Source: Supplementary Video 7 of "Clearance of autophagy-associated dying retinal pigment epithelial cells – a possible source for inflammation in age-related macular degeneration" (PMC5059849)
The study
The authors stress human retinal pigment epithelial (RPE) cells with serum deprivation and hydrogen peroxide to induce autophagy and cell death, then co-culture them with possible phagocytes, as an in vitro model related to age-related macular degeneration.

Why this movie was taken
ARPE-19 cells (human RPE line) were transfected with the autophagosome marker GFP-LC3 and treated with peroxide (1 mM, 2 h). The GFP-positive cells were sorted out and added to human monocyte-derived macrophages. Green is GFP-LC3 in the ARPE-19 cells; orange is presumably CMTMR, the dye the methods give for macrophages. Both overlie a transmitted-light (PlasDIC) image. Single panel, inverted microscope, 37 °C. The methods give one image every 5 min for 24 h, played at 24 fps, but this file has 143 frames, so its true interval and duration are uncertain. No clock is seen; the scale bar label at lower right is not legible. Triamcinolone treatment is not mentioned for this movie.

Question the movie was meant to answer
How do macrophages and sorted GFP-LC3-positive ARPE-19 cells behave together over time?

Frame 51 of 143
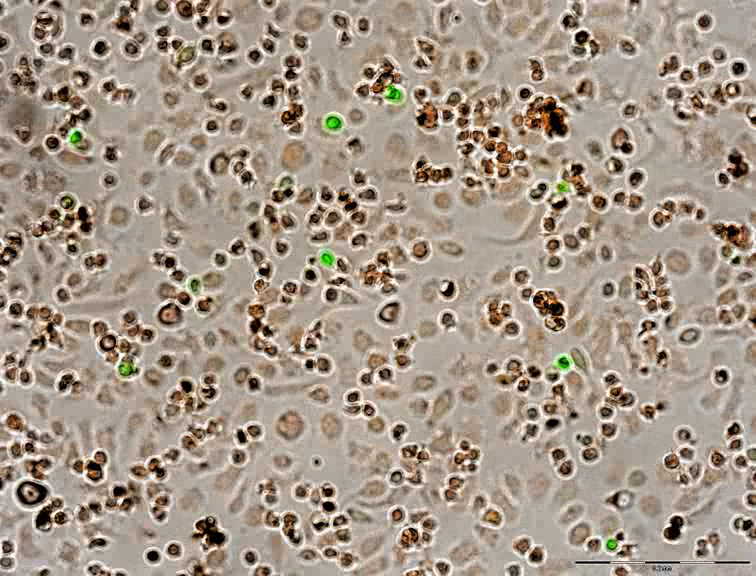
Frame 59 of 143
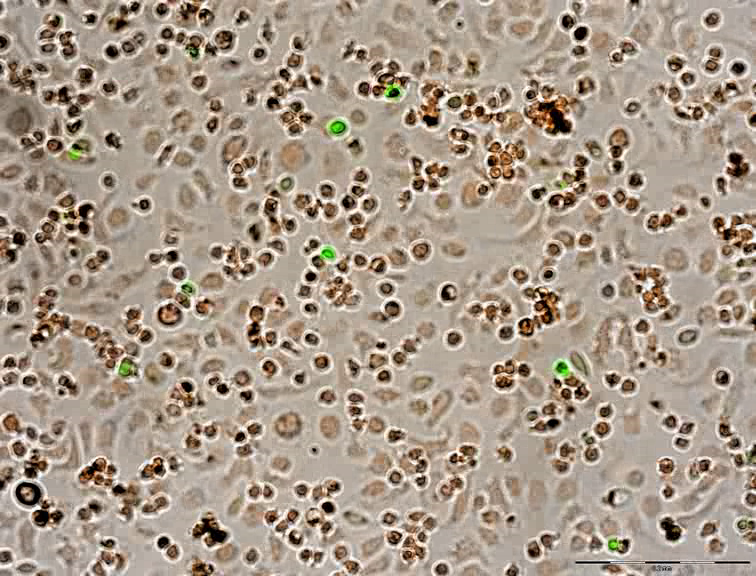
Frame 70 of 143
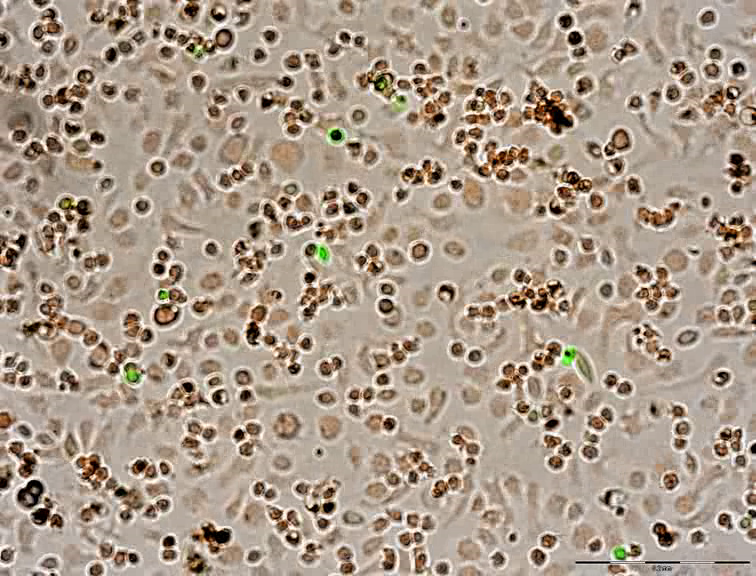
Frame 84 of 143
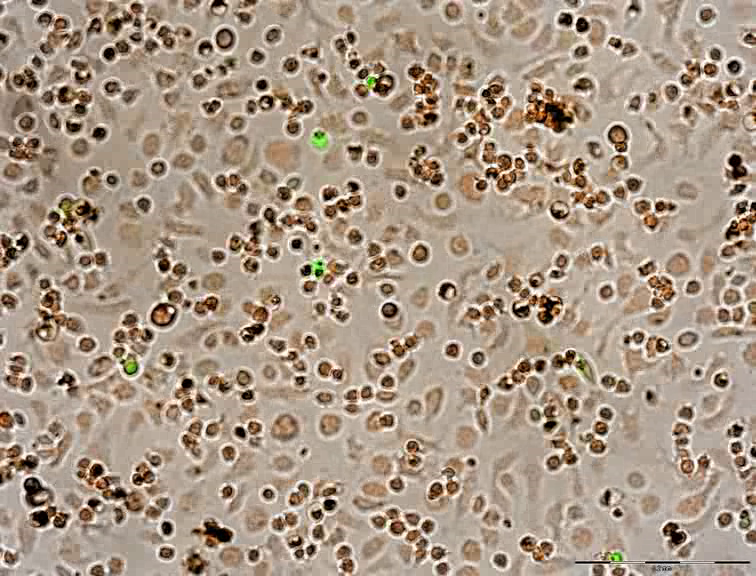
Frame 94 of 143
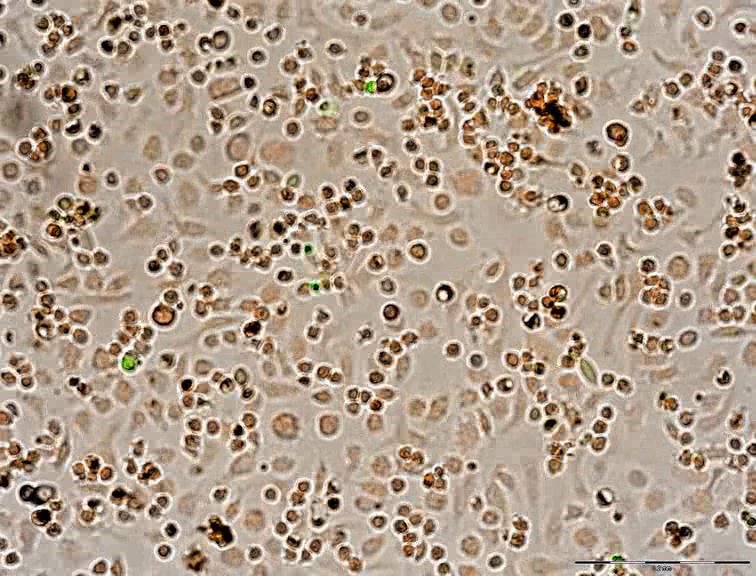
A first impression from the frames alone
A small dark cell may enter the target, leave it again, and precede its failure (emperipolesis-like or entosis-like). Seen: small round cells stay close to this target around frames 41-61. At about 61 one lies against it. By 65-70 a sharp dark disc fills its middle with GFP-LC3 as a ring, by 74 the signal refills, by 78-84 a dark body lies at its edge, and by 86-94 the reporter pales. The left-edge target follows the same order. Inference: the refill rules out rupture at the ring stage, so the disc is probably a separate cell over, under or temporarily inside the target. A phagocyte invading and leaving its target would reverse the expected direction of engulfment. Cell-in-cell entry by leukocytes is known, but here crawling over the target is equally compatible. The repeated order (disc, refill, edge body, loss) makes this worth testing.

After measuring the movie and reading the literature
Dark disc: dying cell itself, probably no invader
A stressed retinal cell that looks as if a small dark cell enters it and leaves again more likely darkens, swells into a pale lobe and bursts as it dies; its "green ring" arises because the movie's colour overlay cannot show green on black.

The first reader saw a dark disc fill a GFP-LC3-labelled retinal cell, disappear, and leave a dark body at its edge before the label was lost, and asked whether a small phagocyte had crawled in and out. The tests that would decide this directly (z-stack, nuclear and membrane dyes, raw green channel, macrophage-free control) are not available. What can be measured argues against an invader.

The order is real. Displayed green at the target's centre drops within one frame (162 to 54, frames 63-64), reaches 8 at frame 69, returns by 74-78 and is gone by 92. The left-edge cell follows at frames 42-65. These are 2 of 11 tracked cells; two more are possible but touch others.

The green ring misleads. The tint colours the transmitted-light picture without brightening it: 0 of 11 bright green cells in frame 1 show the luminance rise an additive overlay would give, and Video 5 behaves the same. Where the transmitted image turns black, green cannot appear; centre green and luminance correlate at 0.93-0.99 in four cells. So the disc shows darkening, not GFP pushed aside. A modest dip of green in the ring itself may be compression or real dimming.

No invader is found. The two nearest round cells stay 19-37 px away beside the target before, during and after the disc stage. A small cell brushes it only after the disc has formed and leaves while the disc remains. The dark object covers 107 px before, 118 px as a disc, and 50 px as the edge body, so the edge body is not a full-sized cell coming out. Equally, shrinkage at the disc stage is not shown.

From frame 77 the target shows a smooth green lobe with a dark body at one side; the lobe fades and the dark body is left. In Video 5, 3 of 18 tracks do the same, two abruptly; most others fade without a clear lobe. Unlabelled cells carry a similar bubble for many frames without bursting. Lytic death of the target is the best reading, at about 80%, inferred from shape. A focus change may add to the darkening, and uptake by a flat macrophage could contribute to the last step.

The passages read cite this movie only as engulfment, and Figure 6 shows bar charts. Swelling and lysis after peroxide and secondary necrosis of uncleared cells are established; immune cells entering other cells is known too but is not shown here.

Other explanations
1. Phagocyte enters and leaves (emperipolesis/entosis-like), about 3%. For: disc like neighbouring round cells; a small cell touches at f65-67. Against: the disc precedes, accompanies and outlasts that contact while the toucher stays separate; 0 near neighbours go missing; no clear enlargement, edge body half size.
2. A small dark cell passes over or under, about 4%. For: single focal plane. Against: same census; no cell is seen to arrive at f64 or leave at f73-77.
3. Lift or focus change of the whole rounded cell, about 10%, possibly contributing. For: a 6 px jump at f63-64, unchanged size, focus-dependent darkness. Against: neighbours keep their look; does not by itself give edge body and loss.
4. Uptake by a flat macrophage at f77-92: not excluded as the final cause of green loss and overlaps with the main explanation; the remaining few percent. It does not explain the disc.

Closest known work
Nearest opened: PMC10657445 (passages): swelling activates NINJ1 and drives membrane permeabilization in regulated necrosis, H2O2-induced necrosis among the modes studied. Same: peroxide, swelling, lysis. Differs: MEFs and molecular assays, no macrophages.
PMC5752838 (passages): review; secondary necrosis as loss of membrane integrity in uncleared apoptotic cells. Same kind of end; no RPE.
PMC3610684 (passages): immune cells, monocytes included, enter tumour cells; two-colour time-lapse. Same direction as the first reader's idea; differs in labelled partners and tumour hosts.
Abstract only: PMC5216131, DFNA5-driven secondary necrosis; PMC9016064, NK in-cell killing.
Left as new: only the description of this order in GFP-LC3 ARPE-19 cells, a minor example.

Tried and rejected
An additive overlay was considered first, since many frame-1 pixels had low red with high green; the luminance test rejected it. The orange-tint test of blending was ambiguous. The first tracker seed missed the cell, corrected in a check. 'Every labelled cell passes through a dark stage' was rejected: 4 of 11 tracks have a multi-frame dark stage, one more a single dark frame, and 6 none. Shrinkage at the disc stage was tested and not found (107 to 118 px). The top, central and right-centre cells touch neighbours and cannot be read cleanly. The last frames of six main-movie tracks and all 18 Video 5 tracks were viewed; most fade without a clear lobe.

